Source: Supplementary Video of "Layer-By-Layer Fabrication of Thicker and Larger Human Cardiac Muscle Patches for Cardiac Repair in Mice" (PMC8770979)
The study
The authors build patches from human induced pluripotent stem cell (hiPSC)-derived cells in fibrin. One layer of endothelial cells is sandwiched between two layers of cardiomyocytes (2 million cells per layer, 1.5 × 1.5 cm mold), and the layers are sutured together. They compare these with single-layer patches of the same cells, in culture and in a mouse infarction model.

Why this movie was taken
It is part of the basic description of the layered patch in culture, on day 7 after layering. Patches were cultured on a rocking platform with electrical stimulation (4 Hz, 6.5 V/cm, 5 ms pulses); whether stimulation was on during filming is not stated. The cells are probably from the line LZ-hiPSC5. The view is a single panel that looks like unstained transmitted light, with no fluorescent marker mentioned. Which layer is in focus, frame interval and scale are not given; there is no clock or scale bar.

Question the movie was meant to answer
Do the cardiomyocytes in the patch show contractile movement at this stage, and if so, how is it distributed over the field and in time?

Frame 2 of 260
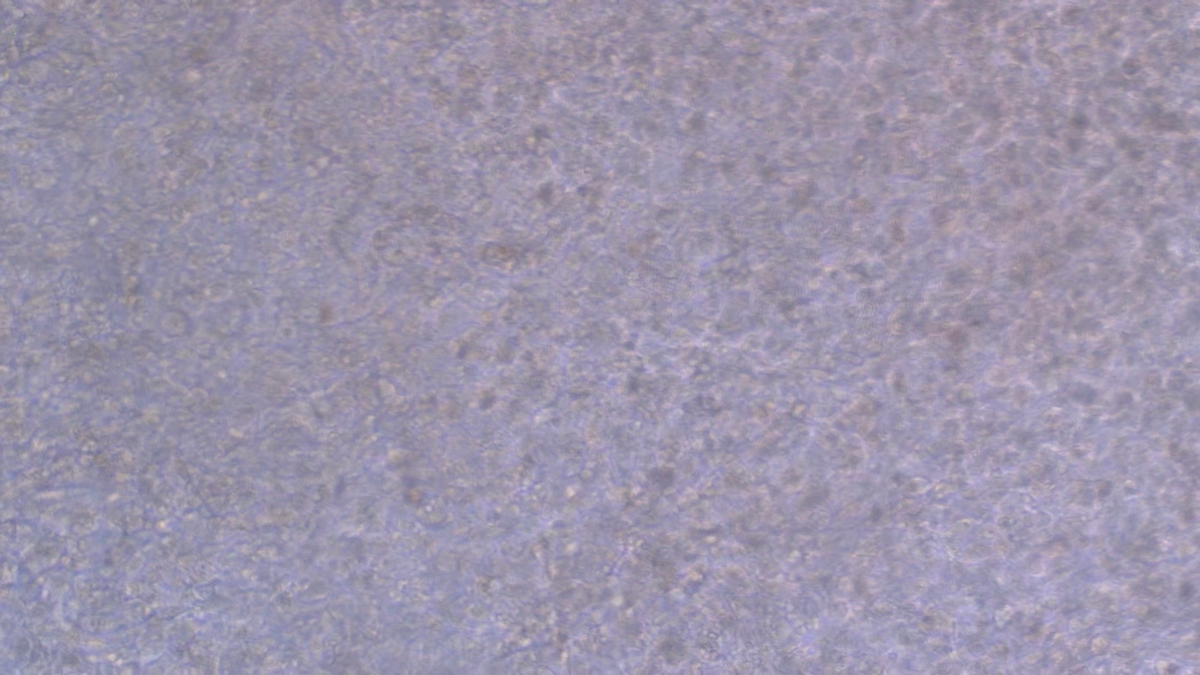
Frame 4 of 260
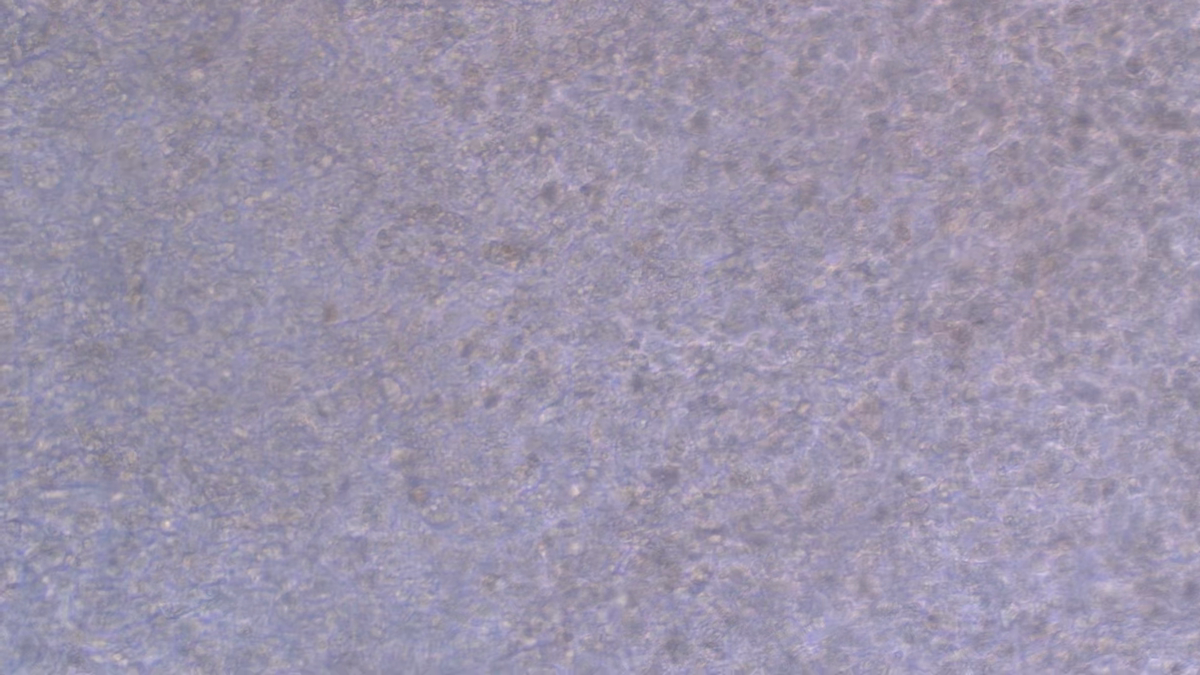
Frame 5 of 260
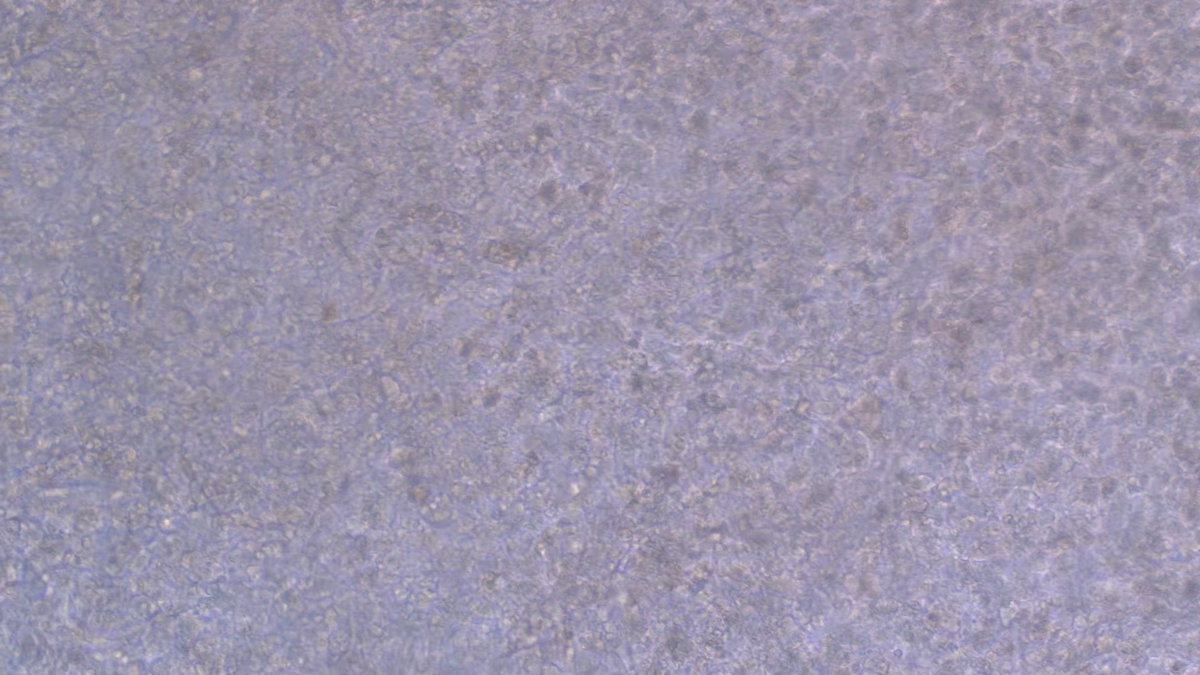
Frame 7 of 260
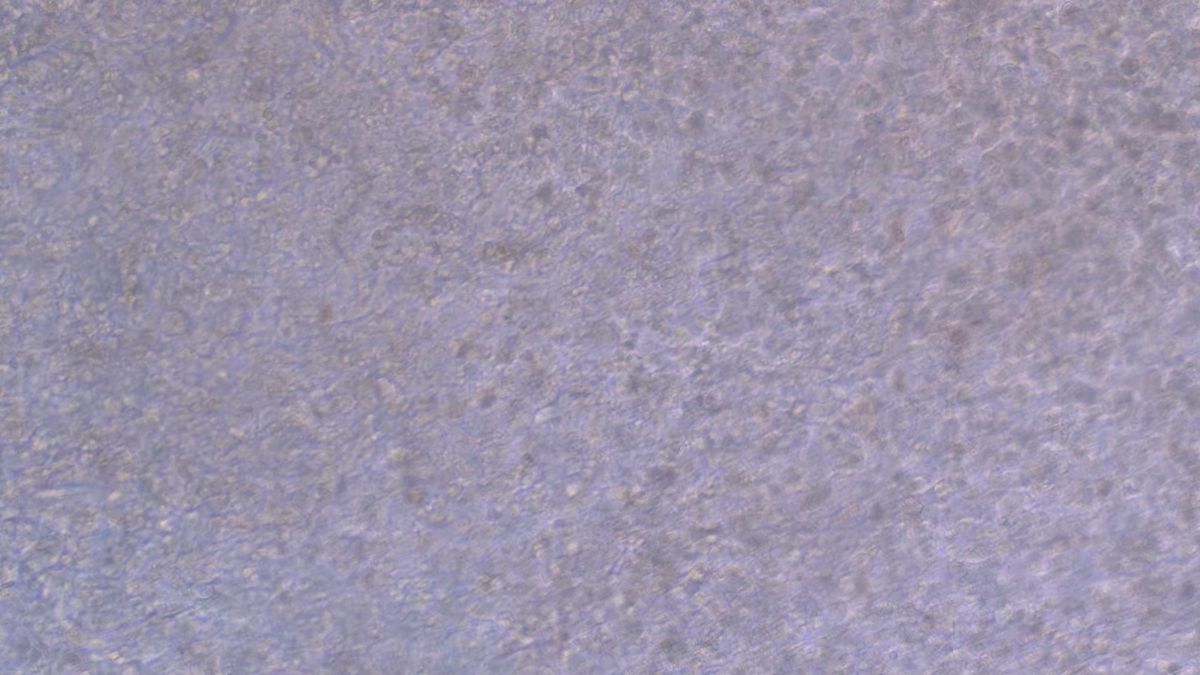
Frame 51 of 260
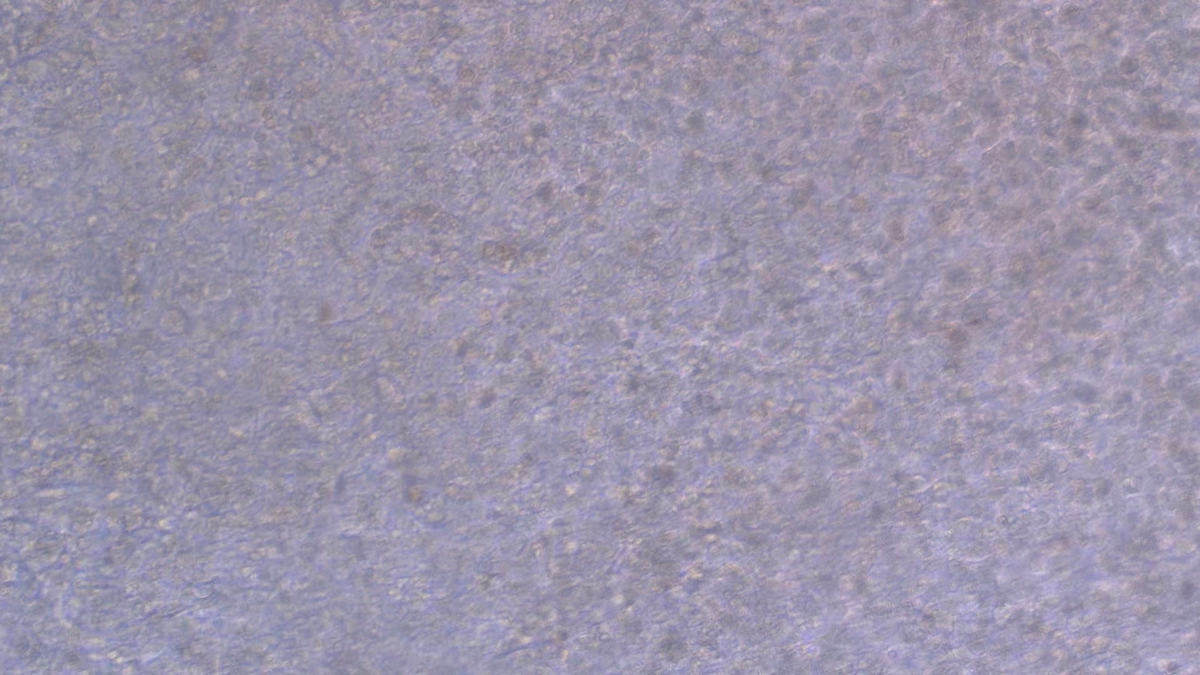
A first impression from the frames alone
The two opposite halves of the cycle are not equally sharp: possible unequal dwell or an out-of-plane heave hidden in the 'sinusoidal' loop. Seen: folding frames on the 6.26-frame period, frames 5, 30, 149 and 193 fall at nearly one phase and show crisp, grainy outlines. Frames 2, 8, 52 and 171 fall about half a cycle away and look softer, with 2 and 52 clearly blurred. A symmetric ellipse has equal speed and parallel travel at opposite points, so motion blur should match. Inference: either the tissue lingers at one end, a higher harmonic that a twitch with unequal pull and recoil would add, or it moves toward and away from the focal plane each cycle. A patch thickening as its cardiomyocytes shorten could do the second, as could a dish vibrating vertically. The notes treat the path as a flat, nearly sinusoidal ellipse and do not explain this. Compression, exposure changes and dropped-frame timing could also create it.

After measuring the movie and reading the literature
Patch looks sharper where its beat slows down
In one film of a beating human heart-muscle patch, one half of each beat looks crisper mostly because the tissue lingers there and some stored video frames keep more detail; a small part of the difference stays unexplained, and movement in and out of focus is neither shown nor ruled out.

A patch moving round a plain ellipse should blur equally at opposite points. The first reader saw that it does not, and that is correct in this one film: 4 of 4 crisp frames are sharper than 4 of 4 soft ones, half a cycle away, and the difference holds when all 260 frames are folded.

The decisive tests for a heave, a z-stack or a blebbistatin-treated patch, do not exist here, and the video frame types could not be read from a file header. What can be measured points mostly to ordinary causes. After repairing the clock for skipped frames, the motion is a sine plus a second harmonic of about 10%. The tissue lingers longer at the right end in 40 of 40 tiles, about 24% of the time against 12% at the left. Sharpness falls with speed without lag. Separately, 117 of 130 odd frames but 26 of 130 even frames are sharper than their speed predicts, and all 9 frames at 30-frame spacing rank in the sharpest 41: a pattern typical of compression. Speed and frame position explain 66% of the variation.

So unequal dwell and a higher harmonic are seen; that they reflect a twitch is inferred. Heave is untested, and some evidence favours a little of it. A once-per-cycle sharpness change remains in 33 of 40 tiles, and at equal speed the right end is 10-22% sharper in most of the upper right. Frame 8 is slow yet soft. Against heave, averaged images at the two ends differ only in fine grain and there is no zoom. Texture-dependent compression remains possible.

Two by-products matter to anyone measuring this clip. Rows lag by about one source frame from top to bottom, at the beat frequency and at half of it, as a rolling shutter would produce; apparent spread down the field should not be read as conduction. And vertical excursion alternates between large and small in 40 of 40 successive beats. This looks like alternans, but the horizontal excursion does not alternate (19 of 40), and the half-frequency motion misses exact locking in both axes, in opposite directions. A second, slow vibration is therefore a serious rival.

The paper says only that beating is synchronous, and none of the figures opened plots movement. Unequal contraction and relaxation phases (PMC7511828), losses from compression (PMC5805275) and drug-induced alternating contractions in human iPS heart-cell sheets (PMC11666346) are already in print.

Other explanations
1. Out-of-plane heave or tilt. For: once-per-cycle sharpness residual in 33 of 40 tiles after speed and frame position; at matched speed the right end is 10-22% sharper in most upper-right tiles, near 0 to -6% at bottom left; registered averages keep the gradient in the finest band (log ratio to 0.28), and a smaller consistent excess at 1.4-2.8 px, with 16 of 40 tiles beyond 3 SD. Against: averaged images of three tiles differ only in grain, correlation 0.88-0.95; the 5.6-11 px band changes in 26 of 40 tiles but with no consistent sign; no isotropic zoom, du_x/dx 0.005% against du_y/dy 0.11%; brightness amplitude 0.014 grey levels. The predicted opposite sharpening elsewhere is seen only at bottom left, within about 1.5 SE. Main cause 0.07; small contributor 0.4.
2. Codec alone: frame position explains 26%, speed 39%. 0.05. Texture-dependent quantisation could produce the residual (inference).
3. Skipped-frame timing: the asymmetry survives correction. Below 0.05.
4. Source of motion: vibration of dish or camera instead of contraction. Most motion is whole-field (2.5 px), with a true gradient of only 0.11-0.13% (20-33 bootstrap SD). Rows are delayed by about 1 source frame top to bottom, equally at f and f/2, as a rolling shutter would give. Contraction 0.7, vibration 0.3; no control film tests this.

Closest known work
Nearest for the finding: PMC7511828 (passages read), motion vectors of paced hiPSC-CM sheets with contraction and fast and slow relaxation. Same: unequal phases of one beat. Differs: monolayer, speed measured directly. What is left as new is only that this clip shows it.
PMC5805275 MUSCLEMOTION (passages read): warns that compression loses pixel information and advises uncompressed video. Same: compression harms beat analysis. Differs: no odd/even sharpness pattern in the passages read.
Nearest for the by-product: PMC11666346 (passages read), alternating strong and weak contractions in hiPSC-CM sheets under isoproterenol, at 1.5 Hz pacing and in spontaneous beating. Differs: force and calcium measured, drug-induced; here only displacement, no drug mentioned.
PMC10643565 (passages read): multifocal imaging of hiPSC-CM clusters, the kind of test heave needs.
PMC3984432: search listing only.

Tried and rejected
- First registration call failed; replaced.
- Sharpness by position after a skipped frame: 6.3-6.7, little effect.
- Brightness pulsation: negligible.
- Lagged speed: worse than zero lag.
- Oriented-gradient blur model: R2 0.56-0.66, and a once-per-cycle term still added up to 0.10.
- Whole-field zoom: not found.
- Exact half-frequency locking: rejected in both axes.
- A travelling mechanical wave as the cause of the row delay: not needed but not excluded.

